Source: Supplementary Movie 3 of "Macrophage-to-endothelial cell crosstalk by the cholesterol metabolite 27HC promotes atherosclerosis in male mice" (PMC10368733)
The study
The authors ask how high cholesterol relates to vascular inflammation and atherosclerosis. They study 27-hydroxycholesterol (27HC), a cholesterol metabolite made by the enzyme cyp27a1, and estrogen receptor alpha (ERα) in endothelial cells, using gene deletion in mice and cell culture.

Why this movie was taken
It is one of four intravital movies comparing vehicle with 27HC in floxed control mice (ERα fl/fl) and in mice lacking ERα in endothelial cells. This one is the ERα fl/fl control given vehicle: a 4-week-old male injected subcutaneously each day for 3 days and filmed on day 4. Rhodamine-6G was injected to label leukocytes; the image is shown in green. Under anaesthesia the mesentery was exposed on a clear dish and its microvasculature recorded at 400x. Single panel; no clock, scale bar or labels are visible in the frames seen, and the frame interval is not stated.

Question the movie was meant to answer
How do labelled leukocytes move along and interact with the vessel wall in a vehicle-treated control mouse, for comparison with the other groups?

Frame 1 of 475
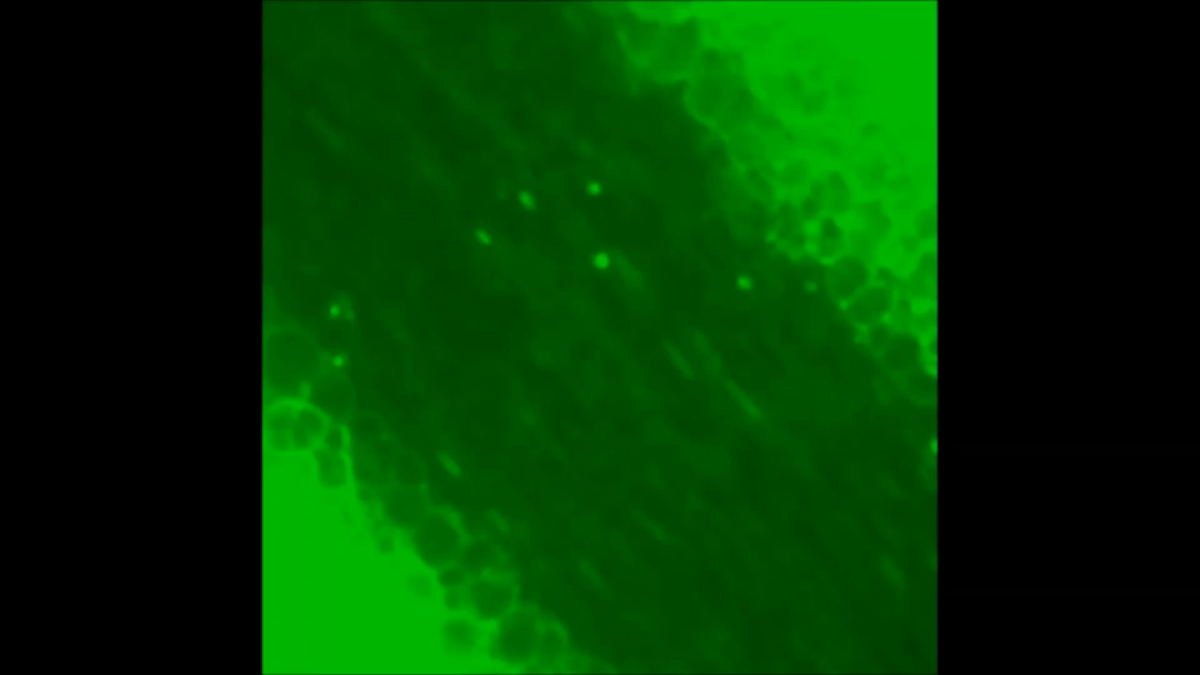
A mesenteric vessel, probably a large venule or small vein, crosses the field as a dark lumen roughly 35 to 40 leukocyte diameters wide between banks of fat cells, whose unstained lipid droplets appear as round dark bodies with brighter rims. Rhodamine-6G accumulates in the mitochondria of living leukocytes; it also labels platelets (PMC3176312), so the smallest dim specks need not be leukocytes. Red cells lack mitochondria, so they carry the labelled cells along without glowing. In venules generally, endothelial P- and E-selectin catch passing leukocytes in brief bonds that make them roll; chemokine-activated integrins can then bind ICAM-1 and VCAM-1 and arrest them. Selectin and integrin-ligand levels therefore set how many cells leave the stream, and the four-movie comparison asks whether 27HC shifts this balance through endothelial ERα. This animal has the receptor but received only vehicle, so it gives the baseline.

Blood is flowing: several leukocytes are smeared into faint streaks along the vessel axis because they travel during the exposure. Fewer than ten stay compact and bright, scattered across the lumen and near its edges, so they are moving slowly or are stopped. Those over mid-lumen may lie on the near or far wall, since the view is a projection. The endothelium thus appears to be holding few cells, but one frame cannot separate rolling from firm adhesion or show the flow direction.

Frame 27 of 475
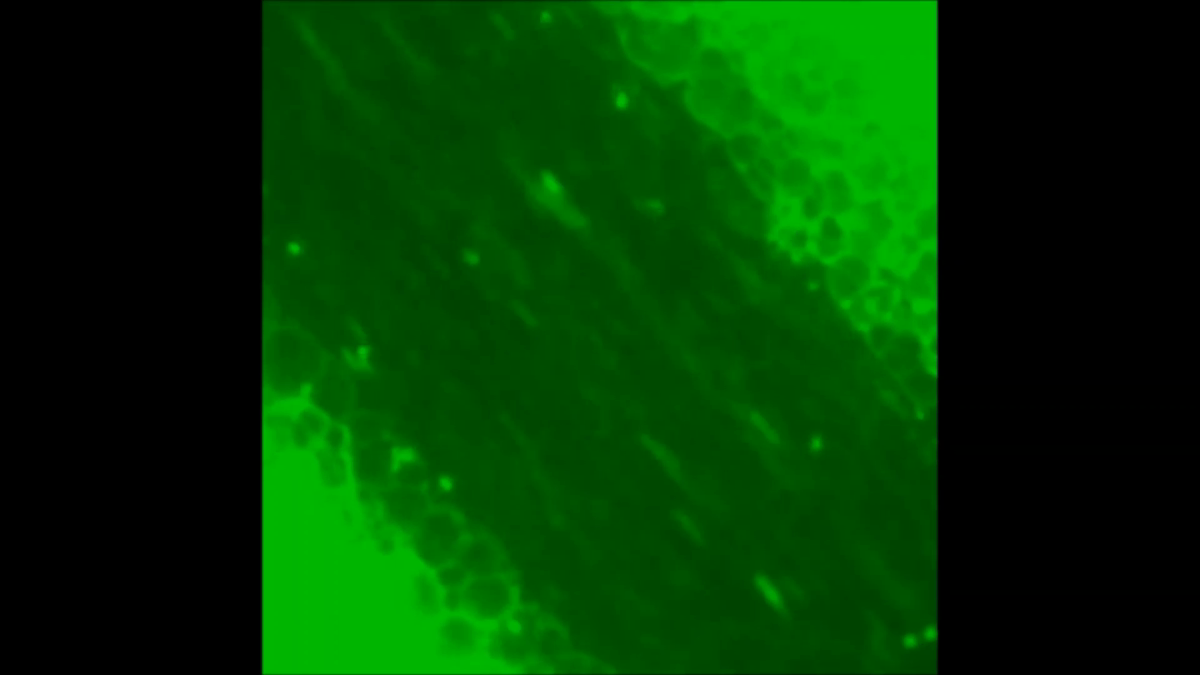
The endothelium is mostly slowing leukocytes rather than stopping them. Two cells along one margin can be followed from the first frame to this one. Both creep the same way, and the leading cell covers about three times the distance of the other in uneven steps, nearly pausing midway. Cells near the opposite margin also advance in small steps, while fast streaks pass along the same axis without lasting from view to view, which marks them as free-flowing. This hesitant travel fits rolling, probably on selectins: bonds at the cell's rear break under shear as new ones form at its front, so speed varies with local bond number.

Most compact cells from the opening frame were therefore rolling or slowed, not arrested. Only a small dim spot at the fat border holds its place; it could be an adherent leukocyte or a labelled cell outside the vessel. New cells keep arriving from upstream, so the rolling population turns over with little sign of firm adhesion yet.

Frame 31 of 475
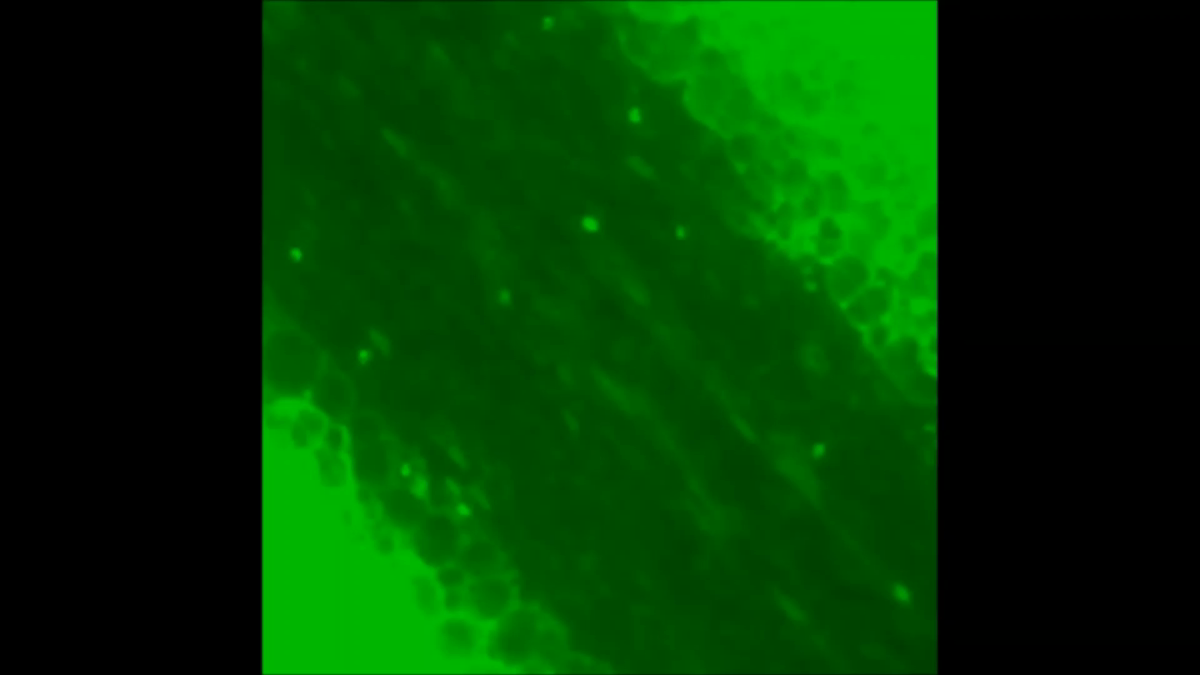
Leukocytes here travel at widely different speeds in the same stream, which separates wall-bound rollers from free cells. A fast smear overlapping a compact mid-vessel cell pulls ahead and leaves it behind, as expected if one is carried by blood and the other is held back by the endothelium. One streaking cell covers over thirty times the distance of the slowest rollers, which barely advance. Near the lower fat bank, an irregular bright patch resolves into separate moving spots, so it was probably several rolling cells overlapping.

Most tracked cells, including that streak, take longer steps mid-interval than at its ends. Recording timing explains much of this: every third frame interval is about half as long as the other two, and streak lengths do not change with it, so the blood need not be pulsing. Bond turnover has to be judged from cells that depart from this shared rhythm. One mid-vessel cell does so: it hesitates while its neighbours advance, then moves off, which fits local bonds breaking. No tracked roller clearly arrests; the dim fat-border spot alone still holds its place.

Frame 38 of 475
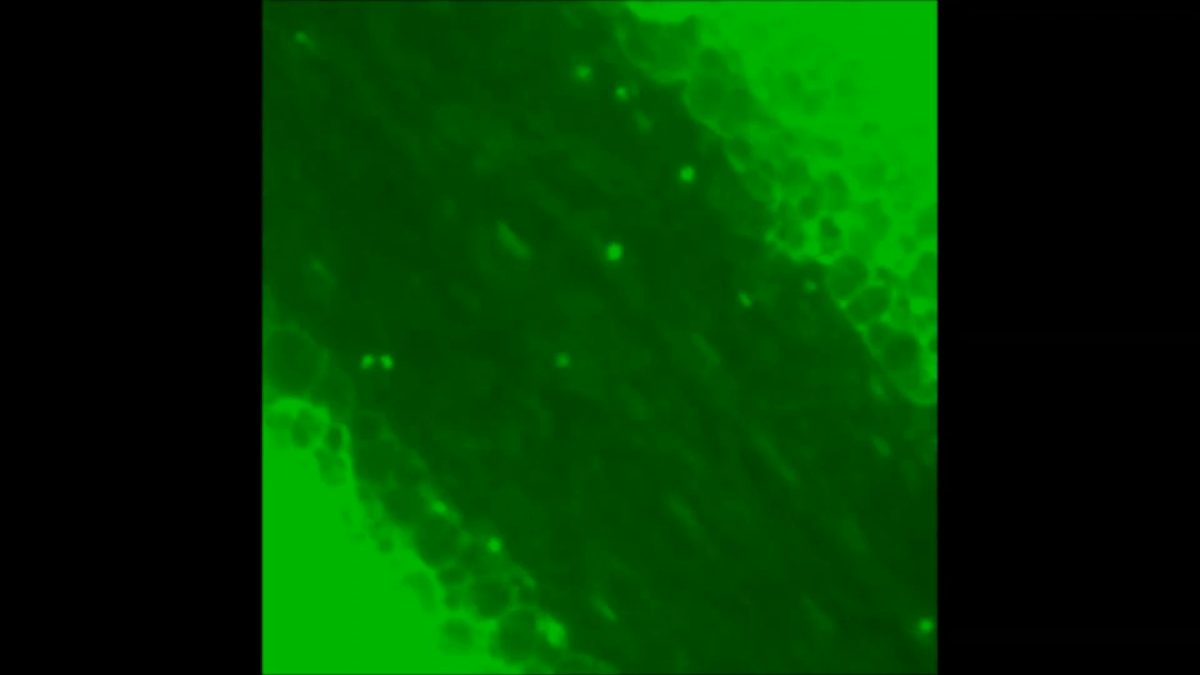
The endothelium is gripping neighbouring leukocytes with different strengths. Near the lower fat bank, one cell creeps less than its own diameter while another, after resting upstream, sweeps in, slows beside it and edges past. Both probably experience similar flow, so the difference more likely reflects selectin bond number, ligand density on each cell or the local endothelial patch. Slow rolling and brief arrest remain hard to tell apart without a known frame interval.

The dim mid-vessel cell barely advances, lurches and smears, then slows, while a brighter roller nearby creeps throughout. This supports bond rupture and re-formation as a cause of stepping. Several other cells also leap, but they start on different frames, so separate releases explain them better than one flow pulse.

Holding is also reversible: a compact cell farther downstream stays almost still, then lengthens and leaps away over two or three frames, as expected when it slips back into the stream. Only the fat-border spot stays fixed, so baseline capture still looks mostly transient.

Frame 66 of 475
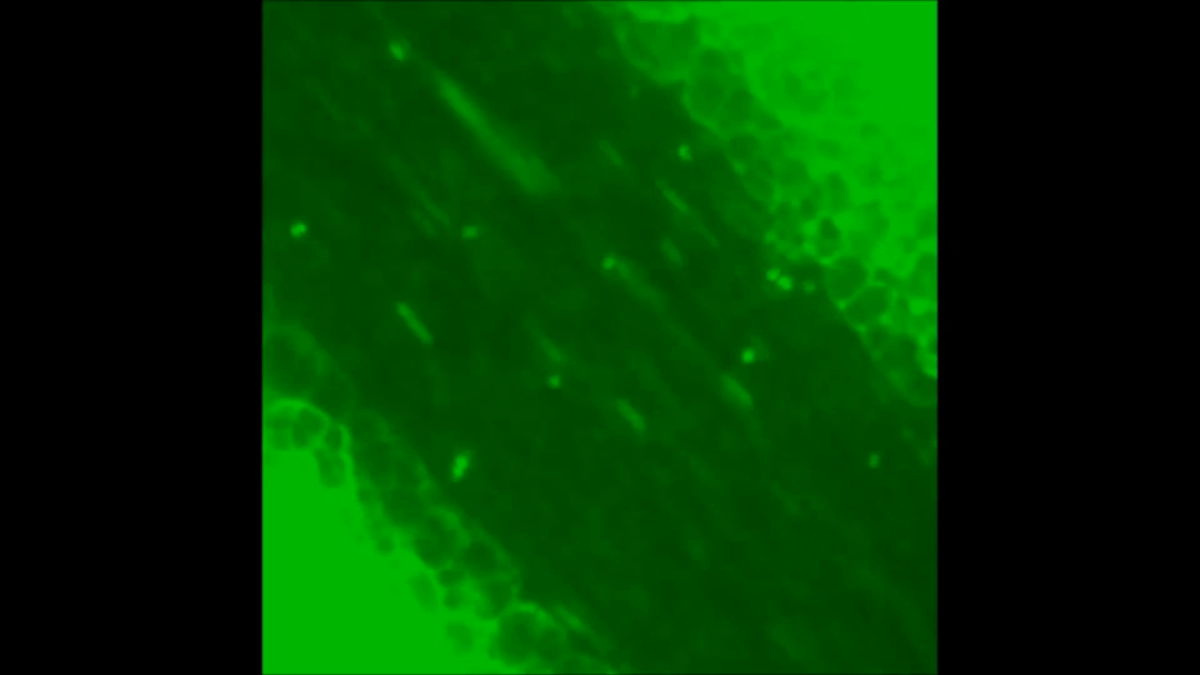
The endothelium keeps several leukocytes rolling, and some now also travel in company. Near the lower-left fat bank, two touching cells advance several cell diameters together, while the line joining them swings from across the field to nearly upright and back. They are probably a loosely bound pair turned by shear. Elsewhere, leukocytes bind each other through L-selectin and PSGL-1, but two independent rollers staying close by chance remain possible.

Along the opposite margin, another close pair separates: one cell lingers while the other probably moves on and closes on a cell farther downstream. That downstream cell had rolled quickly, then slowed almost to a stop, even while its follower kept moving, so stronger local bonds explain this better than a flow lull. It may be starting to adhere, but still creeps.

Capture remains largely reversible: both earlier mid-vessel cells leave their sites, the lower-bank rollers move on, and fresh cells slow into compact spots mid-vessel.

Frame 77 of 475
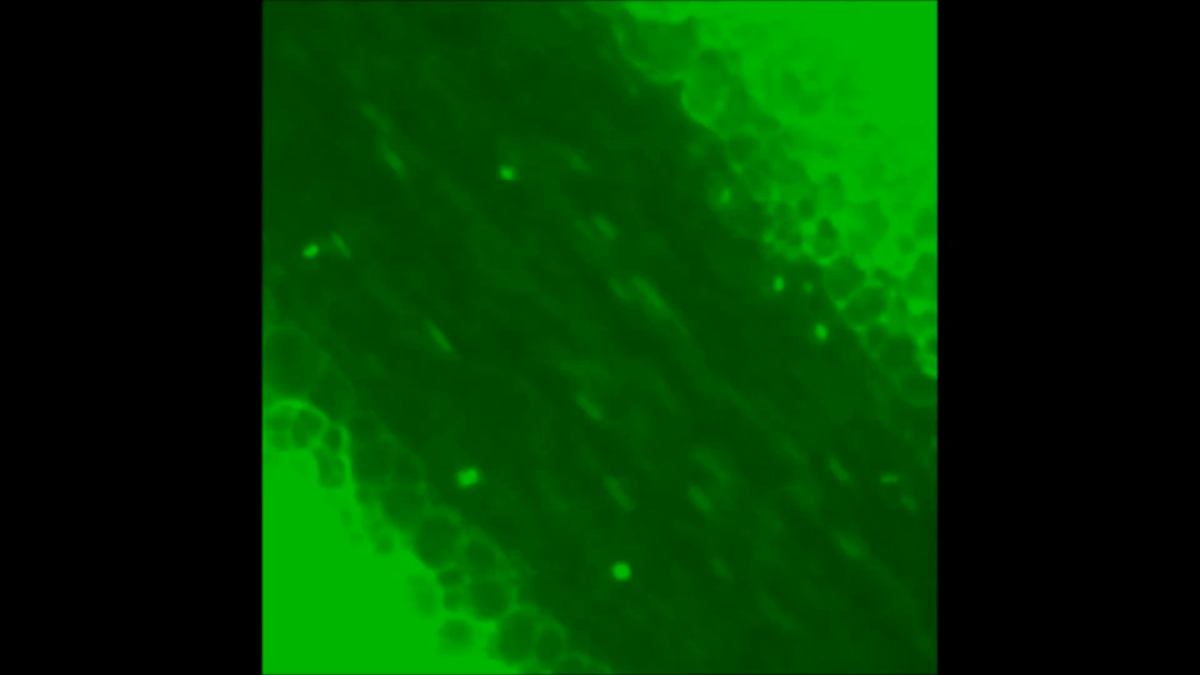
The endothelium is catching and releasing leukocytes at once, and one full capture is now visible. A streaking leukocyte in the lumen toward the lower fat bank slows over several views, then brakes sharply to a compact, creeping spot. The upper-left roller moves faster as this cell brakes, so a flow lull cannot explain it. Selectin tethering is likely; integrins may contribute, but it still creeps, so firm arrest is unproven.

Release is equally clear. A mid-vessel cell held nearly still for most of the interval smears downstream, gaining speed as its last bonds probably fail. At about that time, a cell in the close pair along the upper fat margin leaves its partner. This weakens my suggestion of early firm adhesion there. The near-simultaneous departures could reflect a flow pulse straining weak bonds, or chance.

Near the lower-left bank, the touching pair barely advances while pivoting, and the fat-border spot stays fixed.

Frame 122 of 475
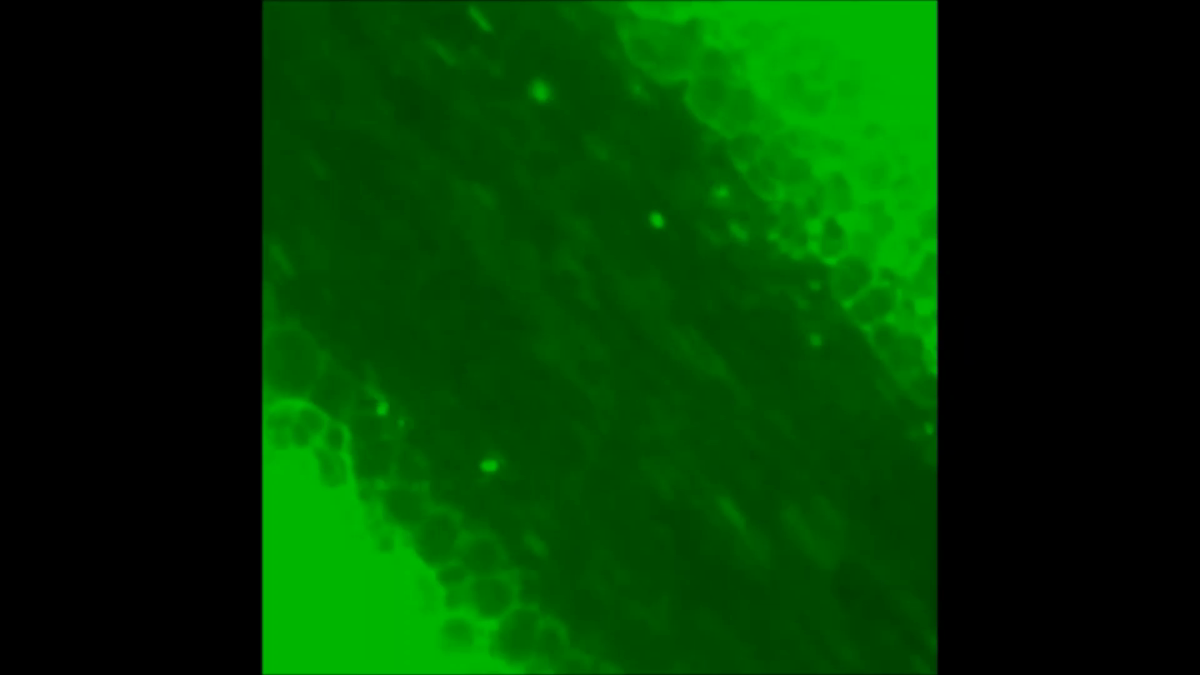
The endothelium keeps leukocytes rolling without holding them for long, and bond turnover on each cell now stands out as the main control of speed. One roller from the upper left can be followed along the lower side for the whole interval, then nearly stalls. During its last long step, a smaller cell nearer the lower-left fat barely moves; as it stalls, that neighbour jumps ahead. Opposite changes at the same moment cannot come from a flow pulse or uneven frame spacing, so independent breakage and renewal of selectin bonds is more likely.

The mid-vessel roller shows the same cycle on a single cell: it nearly stalls twice, then leaps about eleven cell diameters in three frames and brakes at once, as if its last tethers failed and new ones formed. The cell that braked earlier rolls out of the field, so it never arrested. The close pair does not move as one unit: one cell runs about four diameters ahead, the other then catches up, and they leave the field side by side. A loose mutual tether is possible, but shared slowing could also reunite them.

Fresh leukocytes enter along the upper fat margin, replacing those lost. Only the fixed spot at the fat border persists, so firm adhesion remains rare at this baseline.

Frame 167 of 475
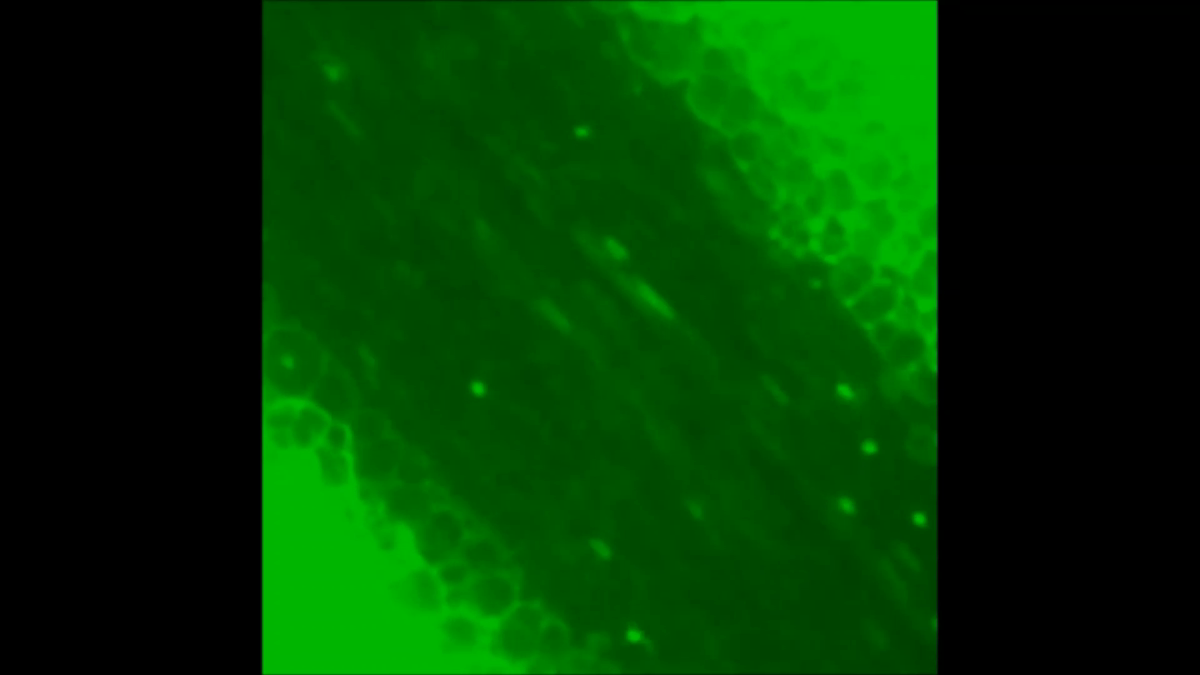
The endothelium keeps handing leukocytes between near-arrest and faster rolling, so even long holds end in release. The roller that had stalled near the lower-left fat creeps by less than its own diameter per view, then smears loose and travels steadily along the bank. As it breaks free, a cell newly arrived at the upstream edge hardly moves, yet that cell later speeds up while the first slows again. These opposite changes further support selectin bonds turning over separately on each cell.

Toward the upper margin, a faster leukocyte runs into a slower roller. The two touch and stay almost in place for about sixteen frames while pivoting, one of the longest holds so far, then part within a few frames of moving off again. The follower may have been caught by its neighbour or by the same adhesive patch of wall. Because release also separates them, the wall may have done most of the holding; mutual binding is possible but not needed.

Several compact cells now occupy the downstream lumen, but those that can be followed are still moving. Only the fat-border spot stays fixed.

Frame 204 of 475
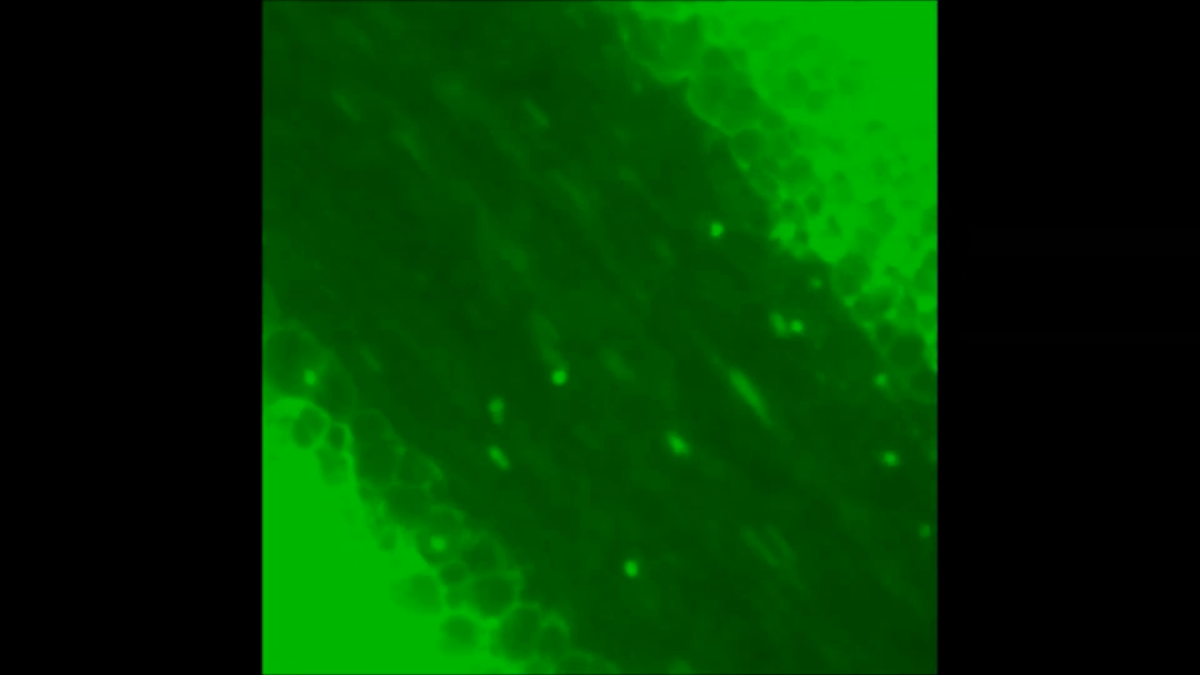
The endothelium continues to lose and regain rollers, so the number of slowed cells rises and falls without an accumulation of arrested ones. Of the four compact leukocytes grouped downstream, most clear quickly; one creeps for about twenty frames, covering less than two cell diameters, then moves on. A mid-vessel roller takes longer steps at about the same time, but the last roller along the lower bank barely moves. The change is therefore not shared by all slowed cells, and uneven selectin bond strength explains it better than a flow pulse.

A fresh series of leukocytes then rolls in along the upper fat margin. One moves steadily, while a cell ahead of it slows sharply and ends beside another that has come up from behind. Closeness may again reflect shared slowing rather than mutual binding.

Some spots overlying the lower-left fat cells are also moving, so the vessel edge and fat overlap in projection. Position alone therefore cannot place the fixed fat-border spot outside the lumen. It remains the only cell-like signal that clearly stays put.

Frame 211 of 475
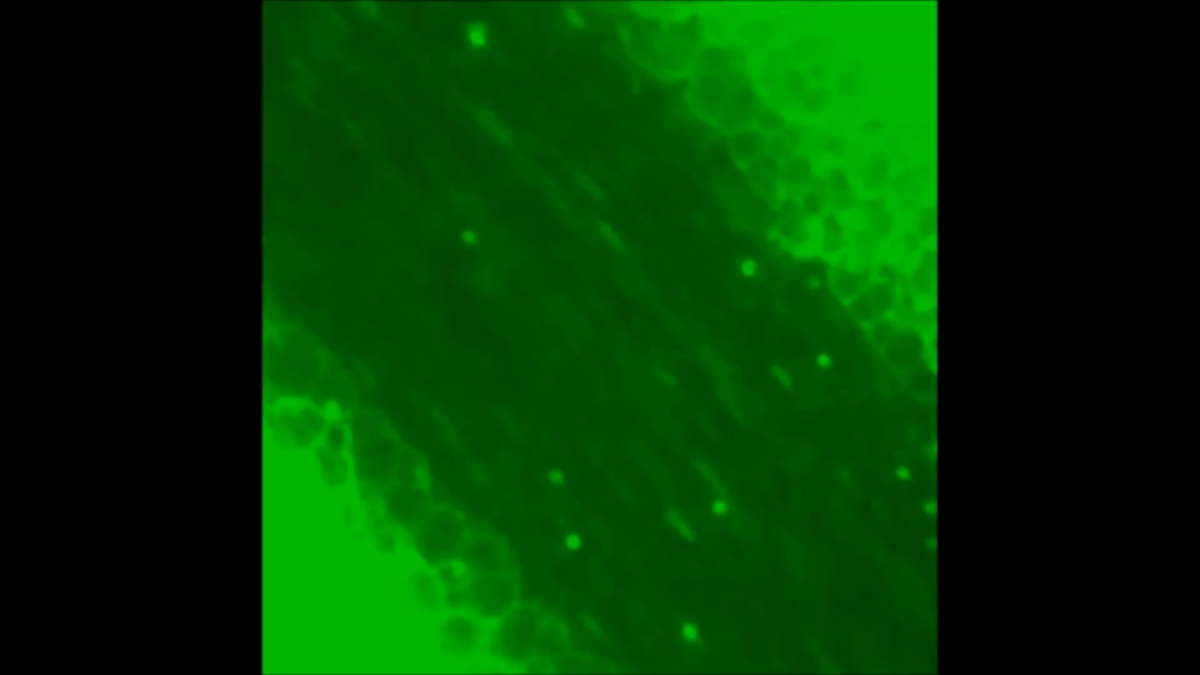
The endothelium keeps catching and releasing leukocytes independently, and a long hold again ends in release. A bright mid-vessel cell and a dimmer neighbour creep almost in place; the dimmer one then jumps several diameters and is held again, while the bright one smears away downstream at close to the speed of the free streaks. Meanwhile a roller beside them brakes to a near-stop. Opposite changes so close together point to separate selectin bonds failing and forming. Earlier, the rollers toward the lower bank take a longer step together, much of it because a full-length frame interval there follows a half-length one.

Upstream in the lumen, a streaking cell probably tethers, turning compact, then slips and slows again. The close pair along the upper fat margin pivots before one cell streaks off and its partner slows, which favours brief shared slowing over lasting mutual binding. Several cells now barely creep, but firm arrest is unproven; only the fat-border spot stays fixed.

